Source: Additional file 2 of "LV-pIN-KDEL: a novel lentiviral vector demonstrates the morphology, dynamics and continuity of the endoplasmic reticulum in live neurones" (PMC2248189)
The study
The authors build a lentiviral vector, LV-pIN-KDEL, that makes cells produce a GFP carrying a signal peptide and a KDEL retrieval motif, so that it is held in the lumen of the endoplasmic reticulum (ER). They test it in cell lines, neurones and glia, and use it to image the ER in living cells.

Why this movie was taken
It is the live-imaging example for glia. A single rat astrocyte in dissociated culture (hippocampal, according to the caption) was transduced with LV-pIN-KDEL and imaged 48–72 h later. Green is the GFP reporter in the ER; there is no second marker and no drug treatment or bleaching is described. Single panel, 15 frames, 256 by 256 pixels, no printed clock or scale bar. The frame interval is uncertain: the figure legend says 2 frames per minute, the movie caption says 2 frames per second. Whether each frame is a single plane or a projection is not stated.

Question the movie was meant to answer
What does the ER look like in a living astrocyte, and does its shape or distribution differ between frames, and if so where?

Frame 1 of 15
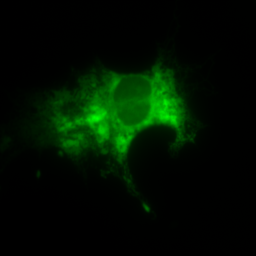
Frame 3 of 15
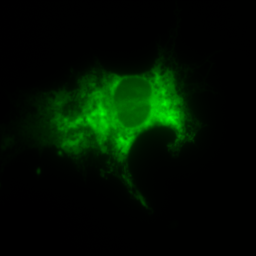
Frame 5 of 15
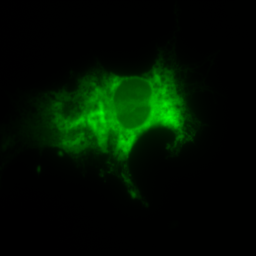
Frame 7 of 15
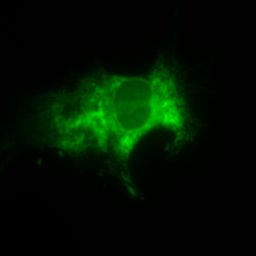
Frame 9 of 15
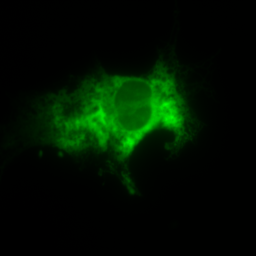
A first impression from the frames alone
An isolated reporter-rich spot travels home in two speed regimes and vanishes at the edge of the network. Seen: the spot creeps toward the cell until about frame 6, then moves several times farther per frame on a nearly straight path. The spike it heads for disappears before it arrives. It dims at the edge in frame 10 and only a bump remains in frame 11, while a neighbouring spot barely moves. Known: KDEL-retained GFP normally lies in one continuous lumen, so a separate-looking piece is unusual. Inference: it is either a true ER fragment that is carried back and fuses, or a swelling on a tubule or thin extension too faint to see. The abrupt speed change suggests a release from a tether, motor engagement or the onset of extension withdrawal, rather than diffusion.

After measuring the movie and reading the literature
A stray ER-bright bead is reeled home
In one astrocyte, one small bright blob lying outside the visible ER network moved straight to the cell edge and vanished there; it is more likely a bead on a very thin arm being pulled in than a loose piece of ER, but the film cannot prove either.

One spot, in one cell, in one movie. On what is seen, the first reader was right. A compact bright spot outside the visible ER network of this astrocyte moves about 24 pixels to the cell edge on an almost straight path, at about 1.2 pixels per frame and then about 4.2, changing near frame 6. Its brightness holds until frame 9, falls in frame 10, and only a bump is left in frame 11. A neighbouring spot has little net motion and the cell drifts far less, so stage movement and bleaching do not explain the travel.

The tests that would settle the meaning cannot be run: there is no membrane dye, no bleaching of the spot and no z-stack. The one continuity test available came out negative: the few pixels of clear gap between the spot and the network hold no thread above controls. Nor does the edge brighten when the spot vanishes, so fusion is not shown; spreading of the reporter or a focus change would look the same.

Two measurements still favour a bead on a thin extension. A narrow tail lies on the far side of the spot in 9 of 9 frames, above every lateral control, and moves with it. The tapered spike that the spot approaches shortens faster from the same frames, as far as frame 8, after which the bead hides it. At the stated frame rate the speed would be slow for a motor and ordinary for a withdrawing edge; that is inference, because the scale bar is not credible for this cell.

Other measurements limit that reading. The bead comes in faster than the spike retreats, so they are not rigidly joined. Two of two other extensions measured shorten throughout but speed up only 1.14 to 1.19 times, against 3.7 for the bead. The acceleration is therefore local, not a cell-wide retraction. That also argues against a pure clock effect, although matching Figure 7 to the movie suggests a longer interval just where the speed changes; the abruptness remains uncertain.

The source paper prints the spot, unmarked, in Figure 7, never mentions it, and reports no fragmentation; its bleaching evidence is in neurones. The nearest work opened, PMC7112762, already describes mobile KDEL-positive ER vesicles apart from the network. What is left is a single bead coming in with a shortening spike. The other movies give no valid control. I rate it a modest new case of a known kind.

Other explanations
Bulb on an ER tubule too faint to see, retracting inside a flat, unlabelled lamella: about 17%. For: luminal continuity is the norm; the tail. Against: no thread in the gap; slow for a tubule retracting on motors (inference).
Separate ER vesicle or fragment carried back and fusing: about 12%. For: no bridge detected in the gap; the spot approaches faster than the spike retreats; it disappears on arrival. Against: far-side tail in 9 of 9 frames; spike shortening with it; no brightening at arrival. The paper's statement of no fragmentation in its live cells is weak evidence here, since its bleaching test is in neurones.
Debris, autofluorescent body or migrasome-like remnant on a fibre, passing over or under the edge or out of focus: about 11%. For: no second channel; a neighbouring compact spot stays at the edge and looks isolated once the network recedes; no brightening at arrival. Against: straight, spike-aligned path and a moving tail.
Drift, bleaching or saturation as the cause of the travel: excluded. A focus change at the final loss: not excluded.
Change of frame interval as the whole cause of the speed change: unlikely, since other extensions rise only 1.14-1.19-fold against 3.70 for the bead; it may add sharpness.

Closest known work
Nearest: PMC7112762 (opened, passages). Mobile, discrete KDEL-positive ER vesicles in the periphery of secretory cells and in neuronal dendrites, shown by EM to be isolated. Same: a KDEL-labelled spot apart from the network that moves. Differs: many, within the cytoplasm, proven separate. What is left as new: one bead outside the visible network of an astrocyte, with a tail, coming in together with a shortening spike and lost at the edge.
PMC2668765 (opened, passages): ER fission after NMDA or glutamate and later fusion in neurones. Same: isolated reporter pieces that rejoin. Differs: stimulated, throughout dendrites, neurones.
PMC10826056 (opened, passages): glioblastoma retraction fibres and migrasomes are ER-Tracker positive and rich in ER-associated proteins. Same: ER material in beads on thin fibres. Differs: tumour cells, not a luminal reporter, no return of a bead in the passages read.
Other search results were not opened and are not relied on.

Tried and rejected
A bridging thread looked positive but failed once spike and spot pixels were excluded; an angular test found the far-side tail and no near-side thread.
The frame-9 spike tip of a check was forced by the search window and is dropped.
General edge retraction as the cause of the speed-up: rejected, the other two extensions measured barely accelerate.
Motion blur as the tail: rejected, the tail is weaker in the fast phase.
Drift and bleaching: rejected.
Unequal intervals: network decorrelation flat, figure labels suggest a longer step at frames 5-7; unresolved but not the main cause.
Automatic detached-spot search: finds the spot in frames 1-8 of this movie, the positive case, but floods with false pieces in COS-7, so it gives no control.
Scale bar not used: it would make this nucleus about 28 by 40 um; speeds in um are order of magnitude only.

